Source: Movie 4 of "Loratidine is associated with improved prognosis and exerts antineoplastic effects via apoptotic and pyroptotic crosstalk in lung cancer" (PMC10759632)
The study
The authors look at whether use of the antihistamine loratadine is related to outcome in lung cancer patients, and test what the drug does to cultured human lung cancer cells and to mouse tumours.

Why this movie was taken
It belongs to a set of scratch wound assays with live cell imaging, used as a functional test of cell migration and cell status. The set covers A549 (movies 1 and 2), PC9 (3 and 4) and HCC827 (5 and 6). By file order this is PC9, a human lung cancer line, and probably the loratadine-treated member of the pair; no label confirms the line or the treatment. The dose is not stated for this movie; the assay is reported in the section on moderate doses (around the IC50). Single panel, greyscale transmitted light, with no fluorescent marker. A vertical cell-free gap lies between two cell sheets. The printed clock runs from 0:00:00 to 72:00:46 (h:min:s), with about 94 distinct images. Scale bar 1000 µm.

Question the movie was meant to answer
What happens to the gap, and to the cells on either side of it, over 72 h?

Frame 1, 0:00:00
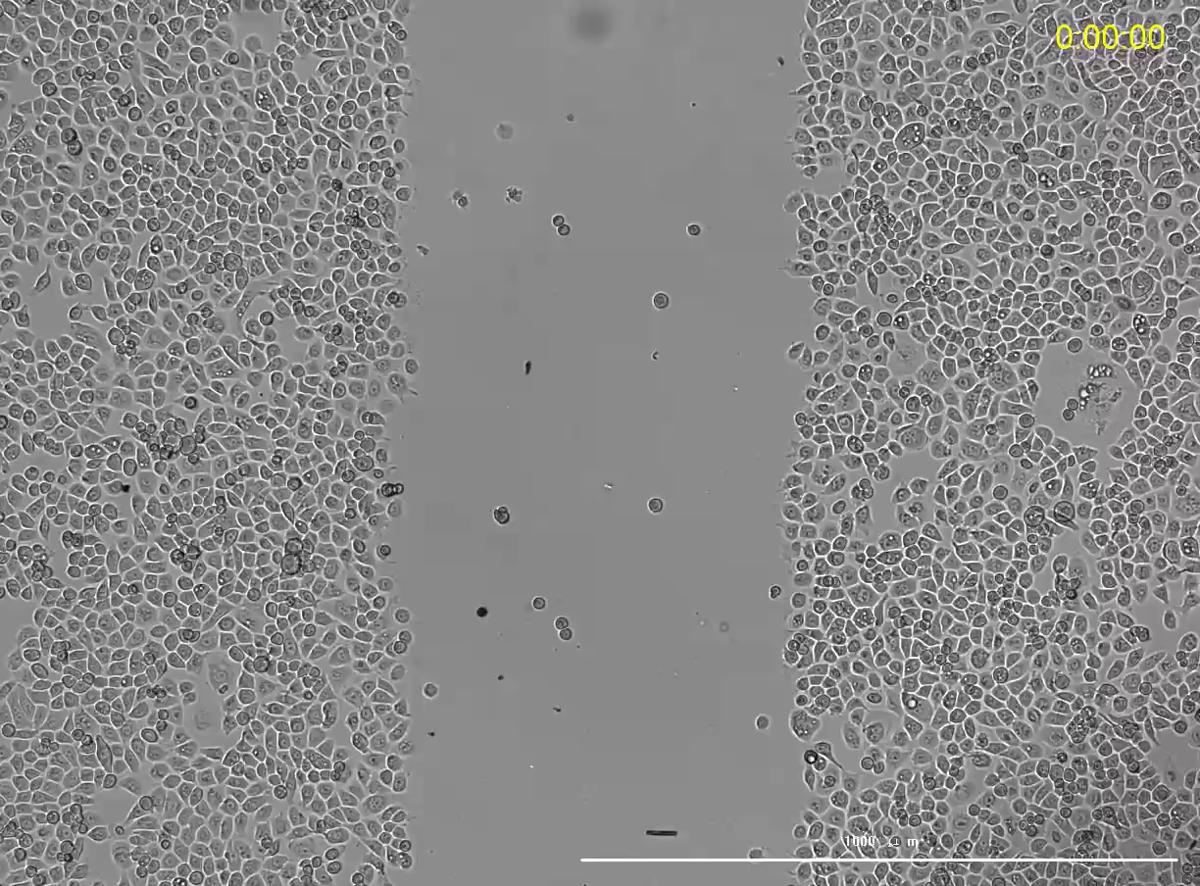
The system is an epithelial lung cancer monolayer, by file order PC9, an adenocarcinoma line known to carry an activating EGFR exon 19 deletion. In such sheets, cells hold to neighbours through cadherin junctions and to the plastic through integrin adhesions. When a gap opens, edge cells lose contact on one side and normally extend Rac- and actin-driven lamellipodia into the free space, pulling followers along, while division supplies more cells. Closure therefore sums migration, spreading and proliferation, minus death and detachment, and 72 h is long enough for all of these to count. If loratadine is present, as is probable, the assay asks which of them it alters.

At time zero the gap is about 640 µm wide and nearly straight-sided. Both sheets are alive and adherent: most cells are flattened, polygonal and tightly apposed, though small holes show that neither is fully confluent. The margin cells are mostly compact, with a few short spikes and no broad lamellipodia, so an advance has not begun. Scattered round, refractile cells lie on the sheets and singly in the gap; these could be mitotic, dying or loosely attached, and those in the gap are probably dislodged by wounding. A few larger cells contain vacuoles, so these precede any visible response.

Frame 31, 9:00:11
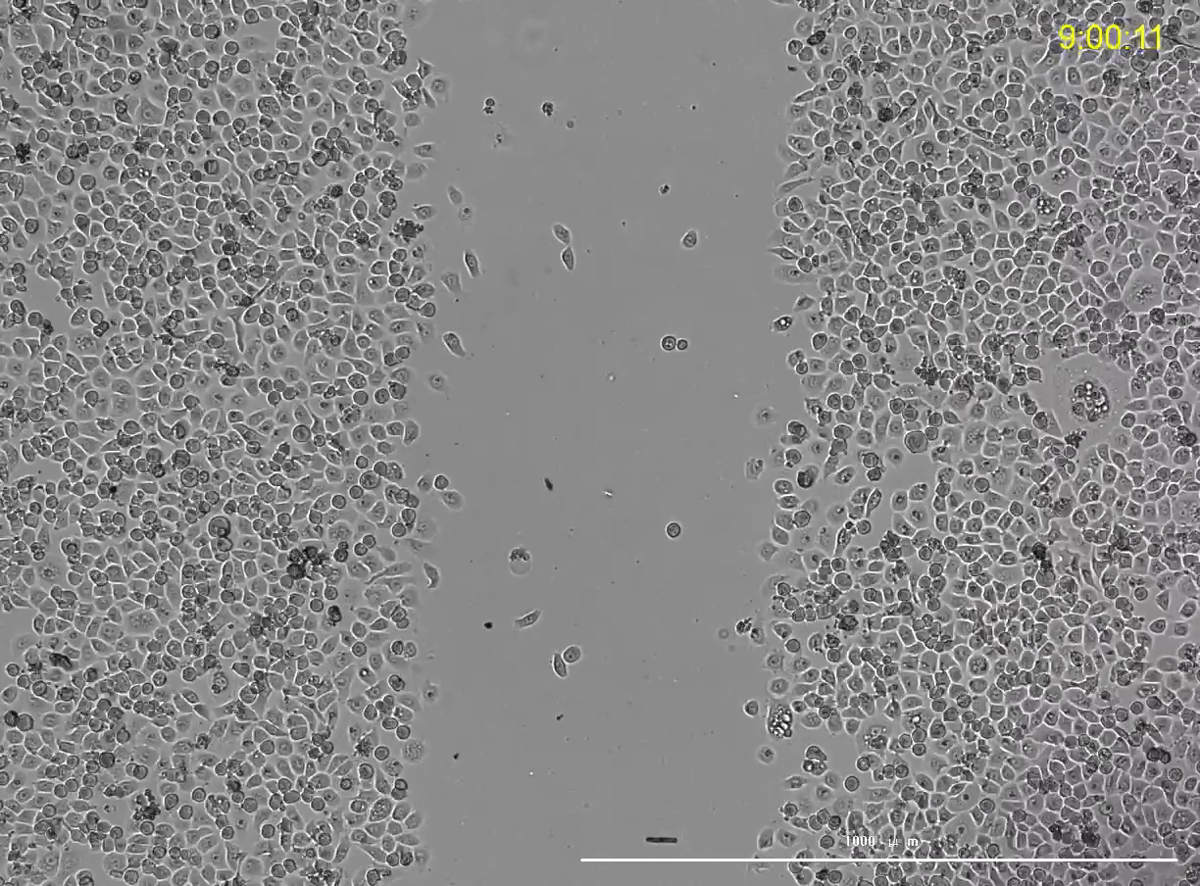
The edge cells have started to move into the gap, but slowly, while cell loss grows behind them. The gap narrows by roughly 50-60 µm in 9 h, about 3 µm/h per side, through small protrusions and loosely attached or single cells rather than a cohesive front. Several round cells in the gap, including a touching pair, have flattened into spindles, so they were viable and have re-formed adhesions; these cells can still polarize.

Inside both sheets, rounded cells and dark, grape-like clumps accumulate, most clearly after about 6 h. Their fragmented look suggests apoptotic blebbing more than mitosis, and loratadine could be driving it, though crowding or wounding could too. A foamy cell at the right margin has become more vacuolated; cationic amphiphilic drugs like loratadine can swell lysosomes, but this is only a guess here. The largest "hole" noted earlier is at least partly occupied by one very thin giant cell, whose vesicles have gathered centrally.

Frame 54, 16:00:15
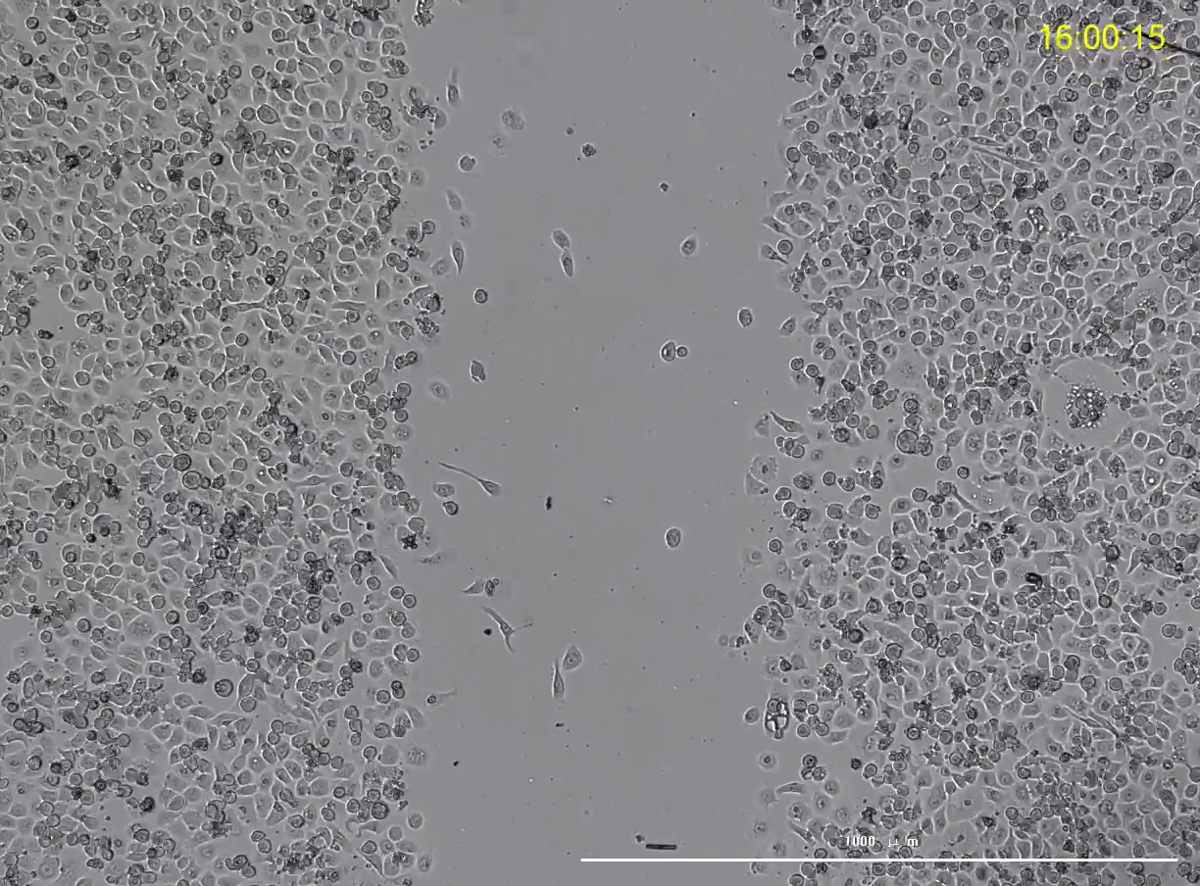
The collective advance has largely stalled: both margins stay close to their 9 h positions and the gap is still about 600 µm wide. Only individual cells keep moving. Beside the left sheet some have become spindle-shaped or branched, one trailing a tail that makes it nearly 100 µm long, so they can still polarize. Such tails often mean that the front protrudes while the rear adhesions release poorly. A cell leaving the right margin moves roughly 60 µm, but followers do not fill in behind it.

Within the sheets, rounded cells and fragmented dark clumps keep accumulating, and spaces open between the flat cells. Persistence over hours fits progressive apoptosis and detachment better than mitosis, which should end in paired, respreading daughters. Losing cells and contacts probably weakens the push and pull behind each front. Vacuoles in the foamy right-margin cell now look fewer and larger, suggesting fusion or swelling, but their identity is unknown. Loratadine remains a plausible cause, untested without the control.

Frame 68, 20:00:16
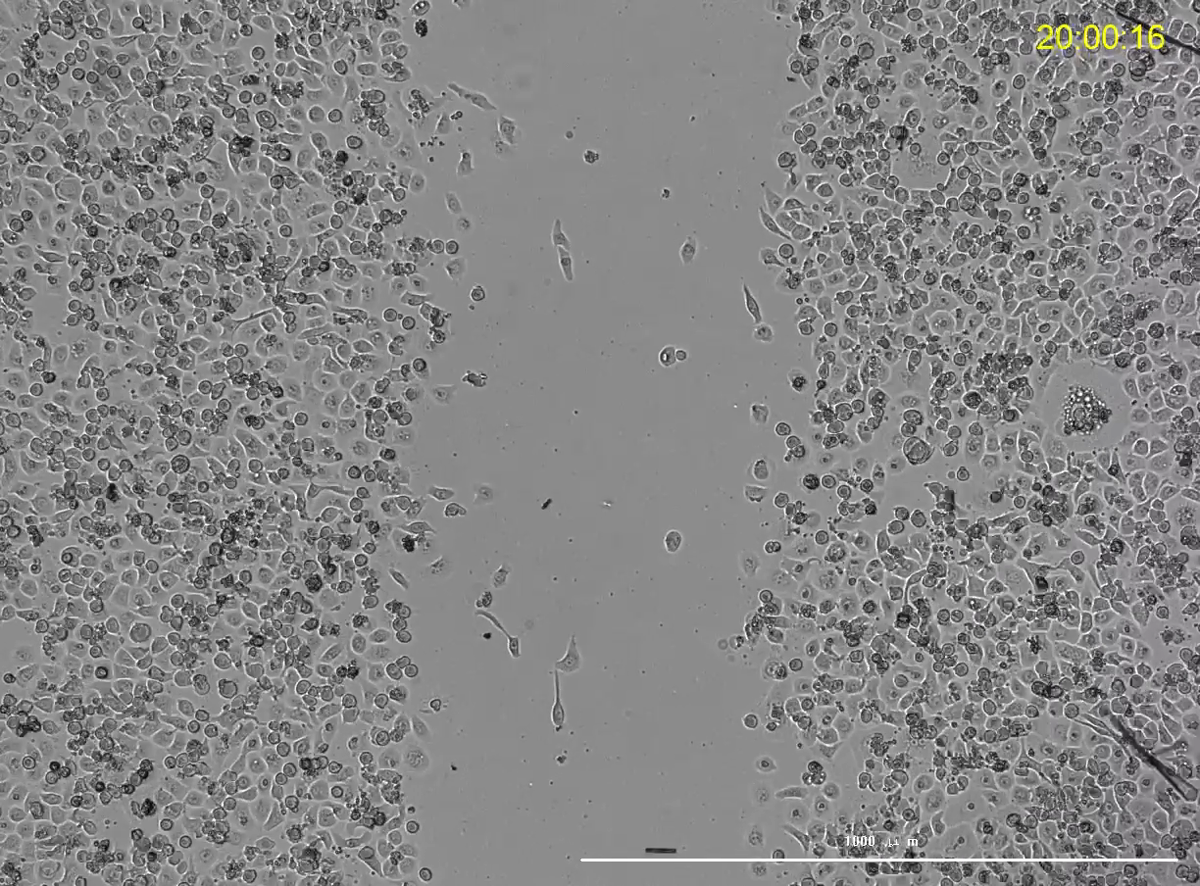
The sheets keep losing cells while closure stays stalled: the gap is still about 600 µm wide, and more rounded cells and dark, fragmented clusters sit among the flat cells, with wider spaces between them. The foamy right-margin cell keeps its large bright vacuoles at 17 h, breaks up at about 18 h, and by 20 h is only a small dark remnant. Its vacuolation therefore ended in collapse rather than recovery; a remnant left in place fits death on the spot, probably with lysis, better than simple detachment. The thin giant cell survives with its vesicles still clustered centrally, so vacuoles alone do not predict quick death.

Motility persists in isolated cells. One at the right margin elongates from a round form into a spindle, and another extends from the left margin. In the lower gap, a paired cell draws out a thin process still linked to its partner, probably by persistent adhesion between them. The cytoskeleton can evidently still polarize, so the stall probably reflects lost cohesion and too few healthy followers more than a complete block of migration. Loratadine remains a possible, unproven cause.

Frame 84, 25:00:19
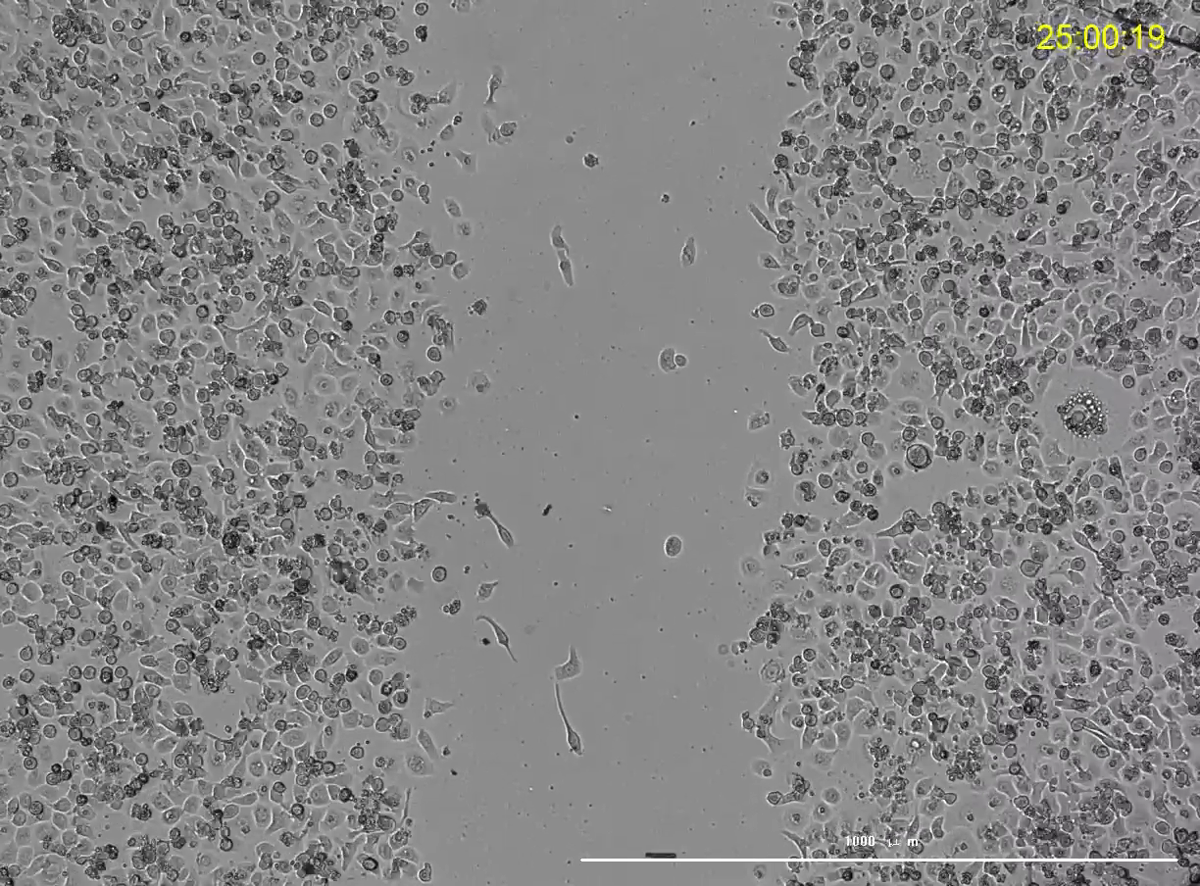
Closure remains stalled while the right sheet loses continuity from within. The gap stays near 600 µm, but below and beside the giant cell a small space widens into a clear wedge, mostly by 22-24 h. Much of it is the footprint of another thin, vesicle-bearing flat cell, edged by elongated neighbours: its outline fades from about 19-20 h and cannot be made out by 22 h, while dark clusters collect at the rim. The hole thus probably opens mainly because a spread cell retracts or dies, with neighbours drawing apart as well. They do not reseal it, so the failure to fill space is not confined to the wound margin.

Single cells still move. One leaves the left margin and stretches into a spindle, travelling very roughly 80 µm in 5 h, without a following sheet. In the lower gap the tethered pair separates further as the lower cell pulls away, lengthening the link. The right-margin spindle has lost its extended position by 21 h, so not every protrusion becomes lasting advance. The giant cell survives; its vesicles pack into a tighter, rounder cluster, perhaps by microtubule-based transport. Whether loratadine causes this is still undetermined.

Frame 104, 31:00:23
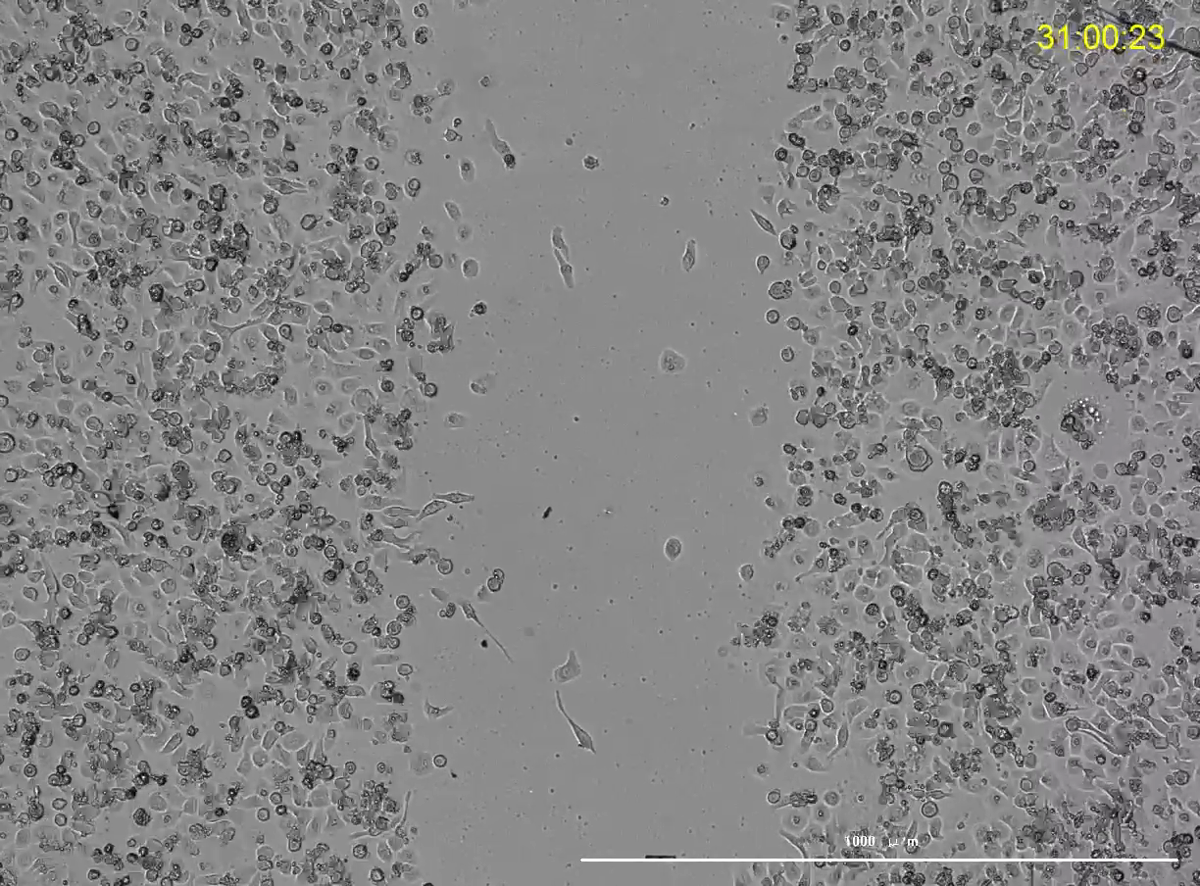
Cell loss now outweighs any supply of new cells. The gap stays near 600 µm, while rounded and fragmented cells in both sheets gather into fewer, coarser dark clumps, exposing thin, flat survivors and bare spaces between them. Dying or detached cells probably stick together and drift free, though transmitted light cannot confirm death. The wedge in the right sheet stays open; a cell at its rim bends into an arched, elongated form without sealing it.

Surviving cells still move, but poorly directed. Beside the left sheet, one spindle, with a dark clump stuck to it, travels roughly 75 µm along the gap rather than across it and then rounds up itself by 29 h. Farther up, another spread cell rounds up by 28 h, and the long spindle draws its body back toward the sheet, trailing a long process. Excursions into free space thus tend to end in rounding or retreat. A few elongated neighbours form a short finger, advancing only about 30 µm. The giant cell's vesicle cluster, tight at 25 h, loosens into fewer, larger-looking vesicles, so that compaction was temporary. Swelling or fusion is possible.

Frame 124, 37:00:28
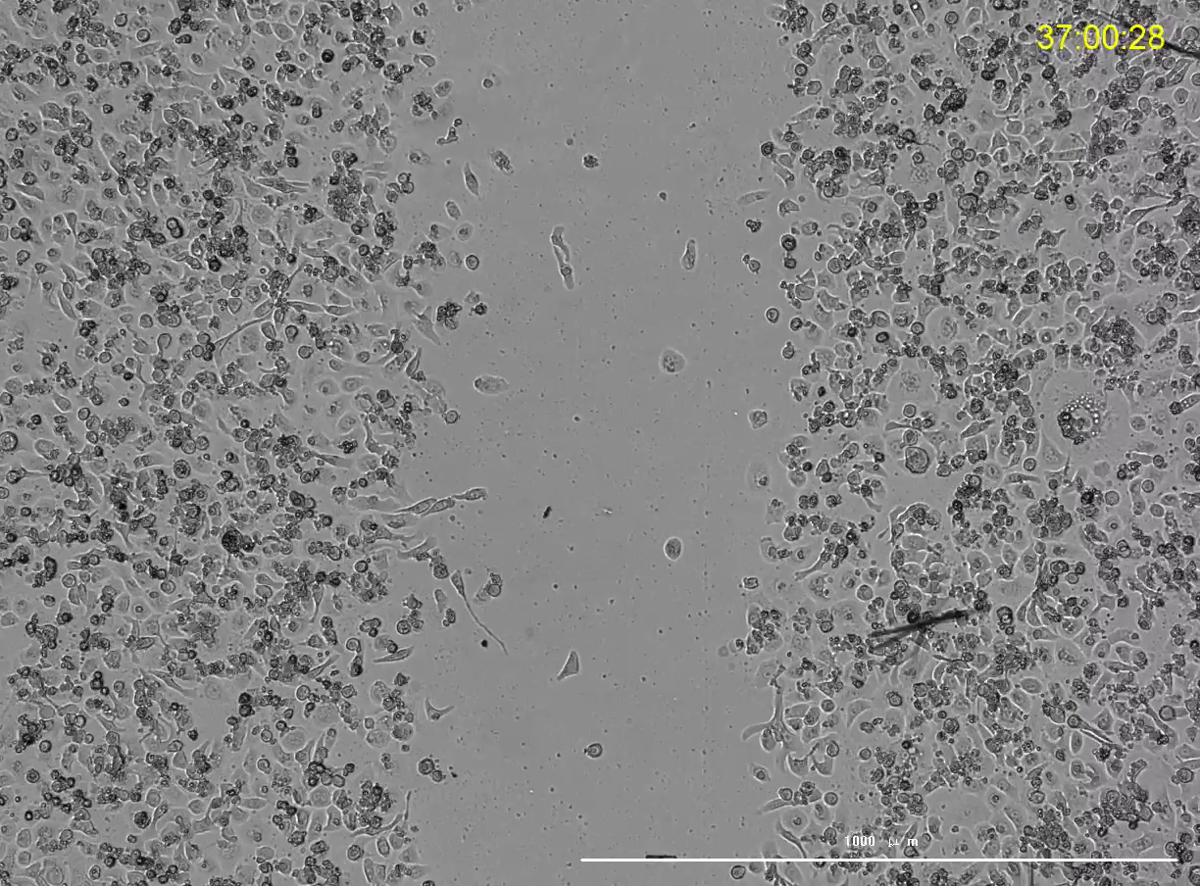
Closure remains stalled at about 600 µm, and surviving cells keep changing shape without gaining ground. Four cell groups well inside the gap have barely moved in 6 h, so remaining attached is not enough; they seem to lack sustained polarity. The left finger becomes a slender chain of cells aligned end to end, yet its tip gains only about 20 µm, suggesting that some cell-cell adhesion persists with little collective drive.

In the lower gap, the tethered cell reverses: by 34 h its body has drawn up beside its partner, leaving a process behind. By 37 h the link is gone and a round cell, probably the same one, sits near its starting place. Its anchored process may have recoiled.

In the right sheet, elongated cells converge on a dark clump by 36-37 h, perhaps pulling on shared contacts; the wedge stays open. The giant cell survives, still heavily vacuolated. Loss continues, with its cause unresolved.

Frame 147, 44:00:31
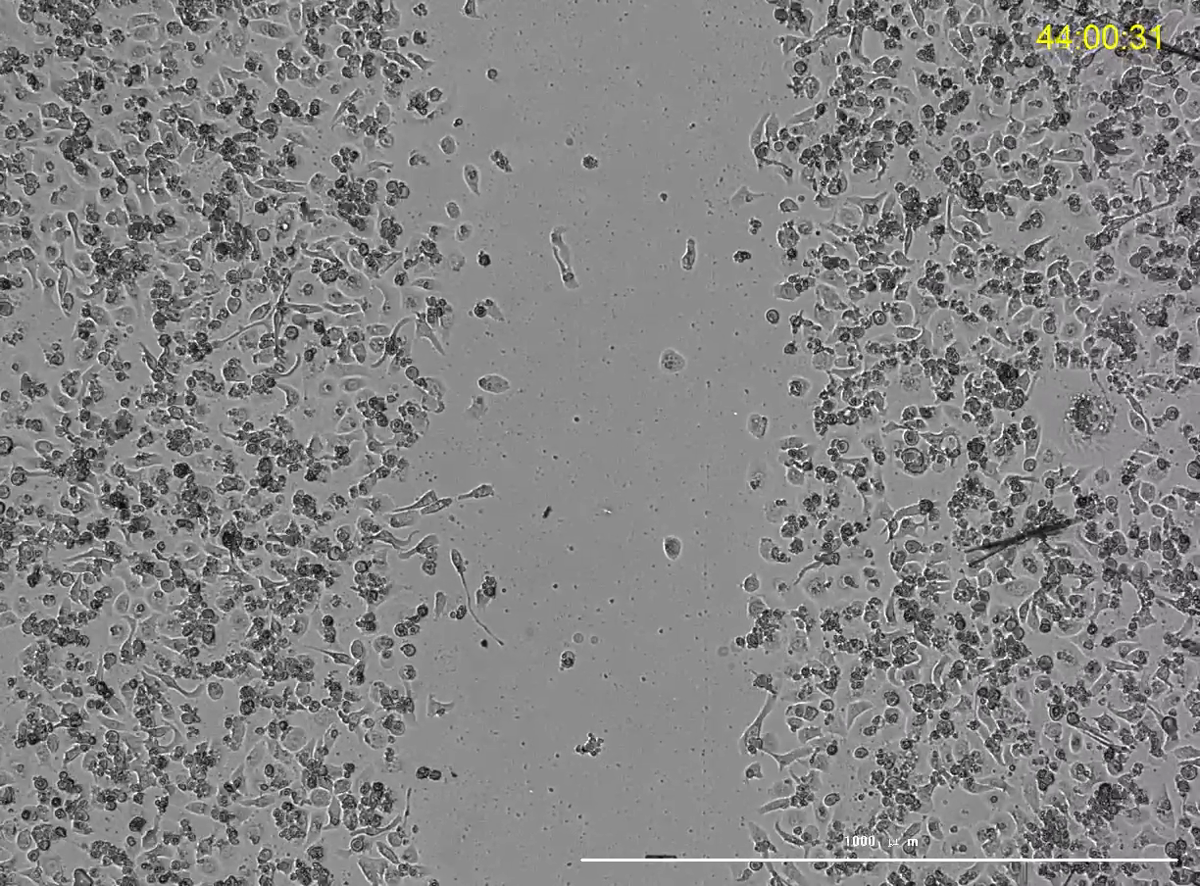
Death now shows clearly in isolated cells, so crowding cannot be its only explanation. In the lower gap, the triangular cell loses its spread shape between 37 and 38 h and shrinks to a dark, granular body by 42 h. Its former partner stays round until about 40 h, turns ragged at 41-43 h, and bursts into a lobed, fragmented cluster at 44 h. Rounding followed by fragmentation fits apoptosis, probably caspase-driven blebbing, though no death marker confirms it. The link lost by 37 h may therefore reflect early withdrawal before death as much as elastic recoil.

The gap remains about 600 µm wide. Beside the left sheet, a spindle's body moves roughly 30-40 µm while its far tip stays anchored, stretching it further. The finger breaks: its tip cell stays joined to the chain by a thin tail until about 42 h, and by 43-44 h a clear space separates them, though the tip has hardly advanced. The cells behind hold their places, so the link between leader and follower probably gave way as the cells pulled or shortened. At the lower right margin, cells elongate mainly along the edge. The survivors can still pull and stretch, but not coordinate. The giant cell persists, showing fewer bright vesicles and a darker cluster.

